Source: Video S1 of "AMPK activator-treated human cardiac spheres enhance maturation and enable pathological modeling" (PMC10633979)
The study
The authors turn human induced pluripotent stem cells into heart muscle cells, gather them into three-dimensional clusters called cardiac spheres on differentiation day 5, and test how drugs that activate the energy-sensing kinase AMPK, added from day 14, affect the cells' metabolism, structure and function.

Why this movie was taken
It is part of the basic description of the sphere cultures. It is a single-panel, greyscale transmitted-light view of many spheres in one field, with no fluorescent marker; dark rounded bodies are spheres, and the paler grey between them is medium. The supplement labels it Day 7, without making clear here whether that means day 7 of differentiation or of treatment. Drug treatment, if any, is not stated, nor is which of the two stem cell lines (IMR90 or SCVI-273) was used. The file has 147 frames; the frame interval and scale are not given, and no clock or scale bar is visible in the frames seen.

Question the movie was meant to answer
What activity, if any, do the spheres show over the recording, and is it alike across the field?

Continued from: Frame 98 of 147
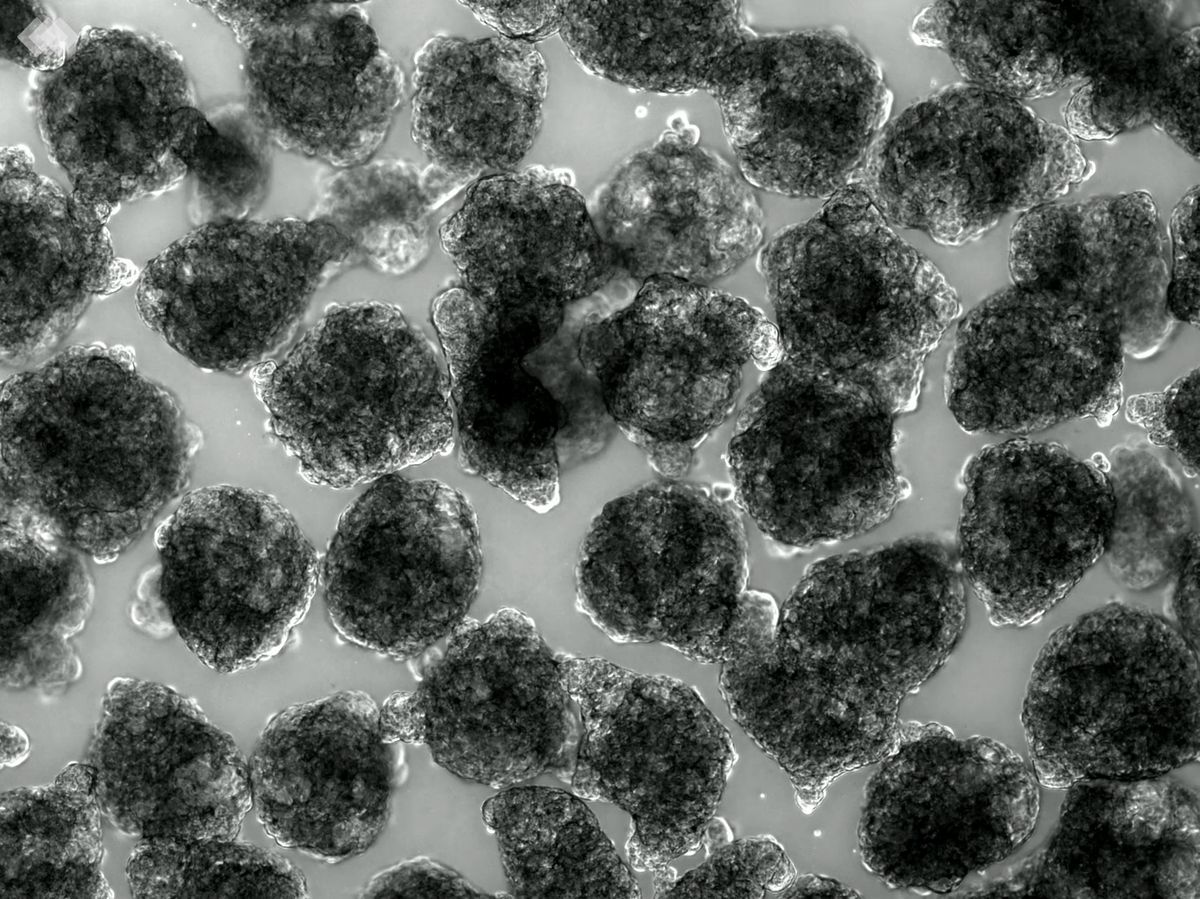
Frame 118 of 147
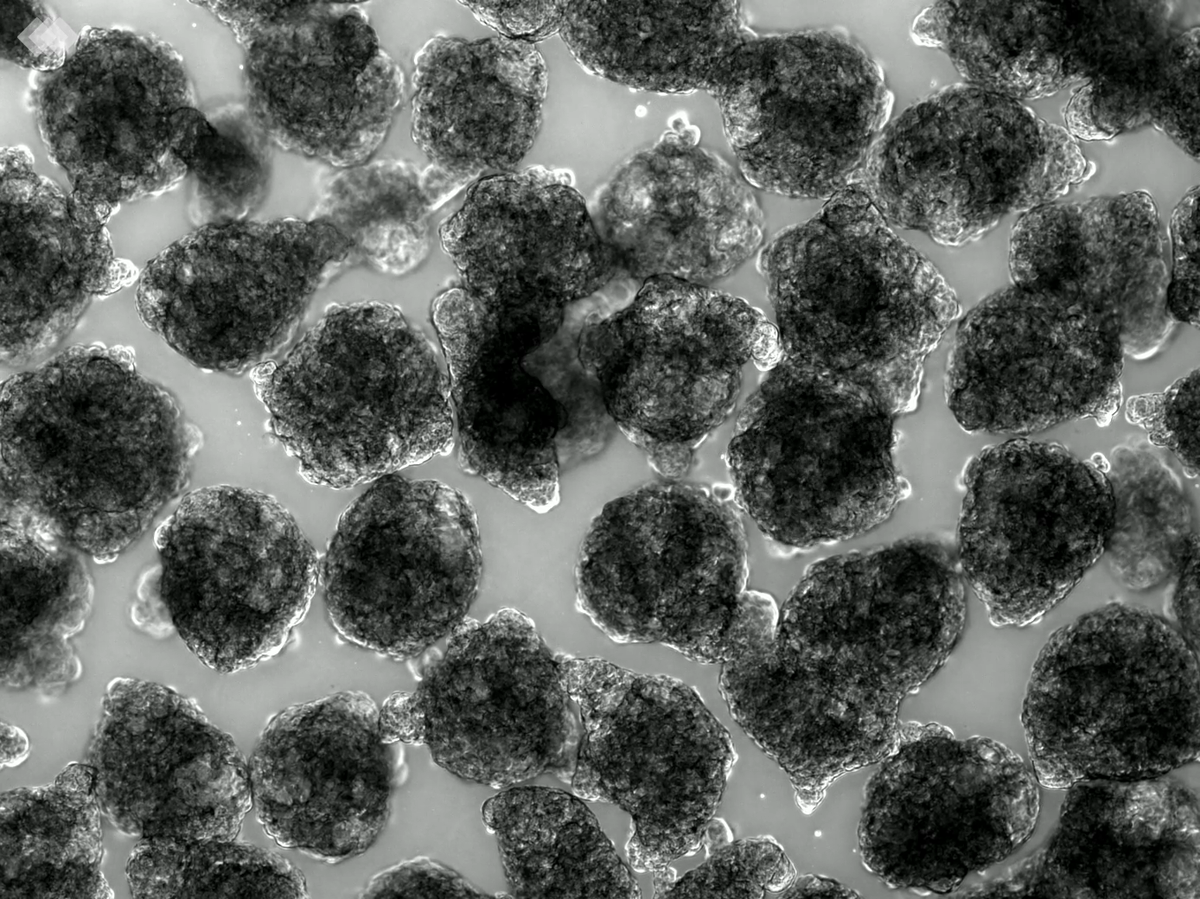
The joined pair right of centre is in mid-contraction again at frame 118, after relaxing by about 103 and resting. Both partners deform together, the upper one only somewhat less than the lower, with its free tip pushed outward. The two spheres therefore act as one contractile unit; gap junctions across the broad contact are the likely reason, although the lower partner's pull may account for part of the upper one's motion.

The lobed aggregate beats at 116, two frames before the pair, although the two had contracted in the same frame at 98. Their timing has slipped within one cycle, as it must if they run on separate pacemakers with different intervals, and this makes the earlier match a coincidence. Two touching spheres near the upper side beat at 103 and 118, the touching spheres at the far side at 101, and the small edge sphere at 114. The tissue is otherwise stable, with contacts and buds back in place after each beat.

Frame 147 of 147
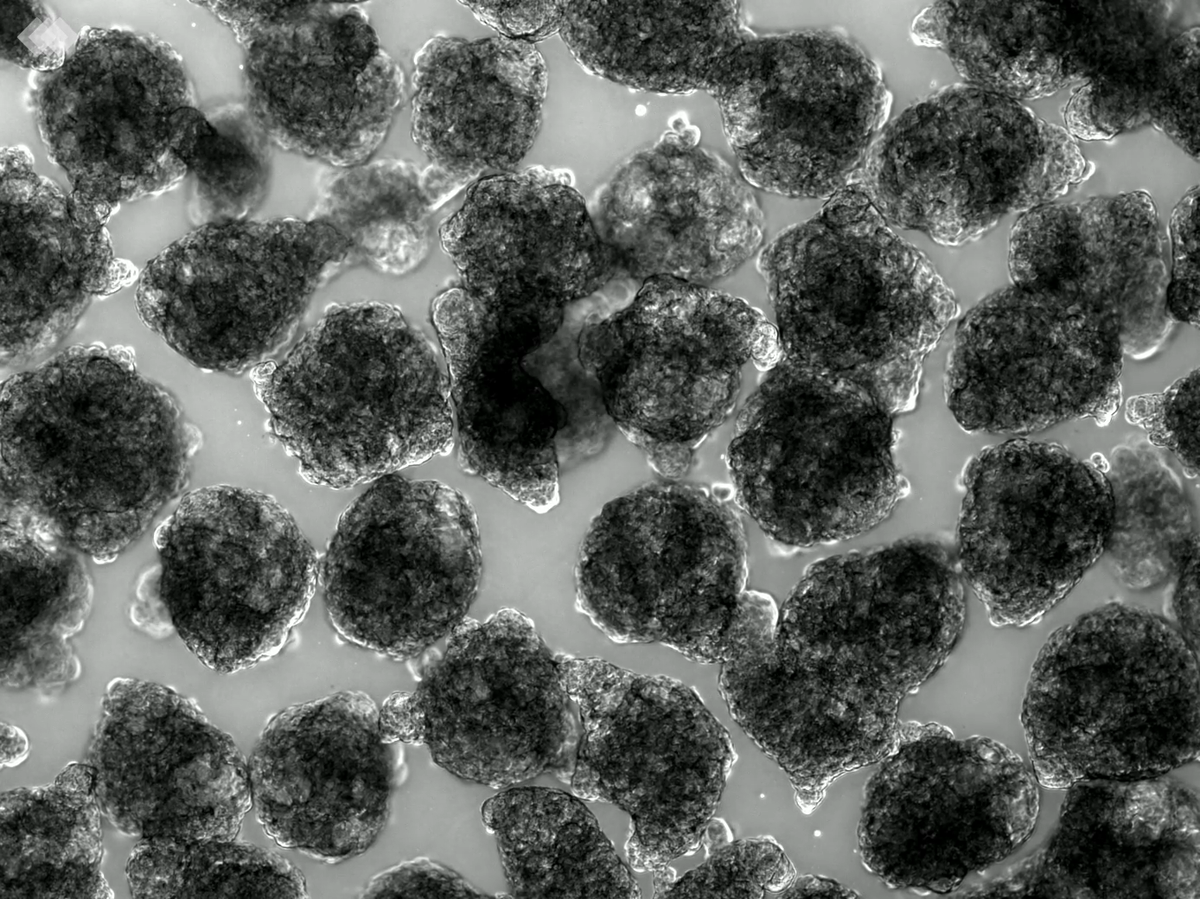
The joined pair relaxes from its deformation at frames 118 to 119, holds one resting arrangement from 127 to 137, and contracts again at 139 into nearly the same shape. Most of the recoil is over by 142, and the pair then rests to the end. The fast shortening, prompt recovery and longer rest fit a calcium transient that switches the myofilaments on briefly before calcium is cleared. The upper partner peaks in the same frame and its free tip moves outward, so it is co-activated or pulled through the contact at every beat.

The other spheres keep beating out of step with the pair: two touching spheres at the far side at 121 and 141, the lobed aggregate at 133, the small edge sphere at 136, and the fused pair near the lower middle at 134 to 135. Several intervals are longer than at the start, for example 20 frames instead of 18 in the far touching spheres, while two spheres near the upper side still beat every 15. Unequal slowing is probably a change in the cells, such as slower pacemaking as the dish cools, rather than only a change in frame timing. The rate in real time remains unknown.

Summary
The spheres are dense aggregates of stem-cell-derived cells, and nearly all of them beat spontaneously: of 36 regions followed, 32 repeat a brief deformation at a regular interval. Each beat lasts one or two frames, recoils over about four more, and shifts cells by only about one per cent of a sphere's diameter. This fits a short calcium transient, shortening of the sarcomeres and elastic recoil, although no calcium reporter is present. Outlines hardly shrink; a contracting sphere shears inside and bulges in places, as tissue of nearly constant volume should.

The joined pair right of centre is one of the clearest units. Both partners contract together at frames 1, 20, 39, 58, 78, 98, 118 and 139, so the opening frame already catches them in mid-beat. Intervals elsewhere run from about 12 to 22 frames. Contacts and buds persist, with no obvious net fusion or shedding.

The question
The movie answers it: the spheres beat rhythmically, but not alike across the field. Separate spheres keep their own intervals and drift in and out of step. Spheres that touch broadly or are fused usually beat together, as in the joined pair, the lobed aggregate beside it and several others. A few regions, including a pale out-of-focus sphere, gave no reliable rhythm and may beat too weakly to see. Beat rate in real time, force, calcium activity and cell identity remain unknown. In a related monolayer protocol some cells began to beat about 8 days into differentiation [PMC7985185], so beating at day 7 of differentiation is plausible; if Day 7 means treatment, a drug may be present.

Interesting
First, rhythm follows tissue contact. The small sphere at the near edge leads the pair by 8, 7, 6, 5, 4 and then 3 frames over six successive beats, the steady slip of two independent pacemakers with slightly different intervals. The pair's two partners, by contrast, never separate by more than a frame. I am confident of the timing, less so of the cause: gap junctions are likely, but cardiac spheroids can also synchronise through mechanical coupling alone [PMC8313529]. Blocking gap junctions while imaging voltage would separate these.

Second, in the fused pair near the lower middle the left partner leads the right by one frame in all ten beats. The impulse probably starts on the left and crosses a slowly conducting bridge. I am moderately confident, since one frame is the limit of resolution; faster voltage mapping across the bridge, with connexin 43 staining, would test it.

Third, many intervals lengthen during the recording, by up to about a tenth, while a few hardly change. Cooling outside the incubator is my guess, with low confidence; unequal slowing argues against frame timing alone. Repeating the recording on a heated stage with time stamps would test it.

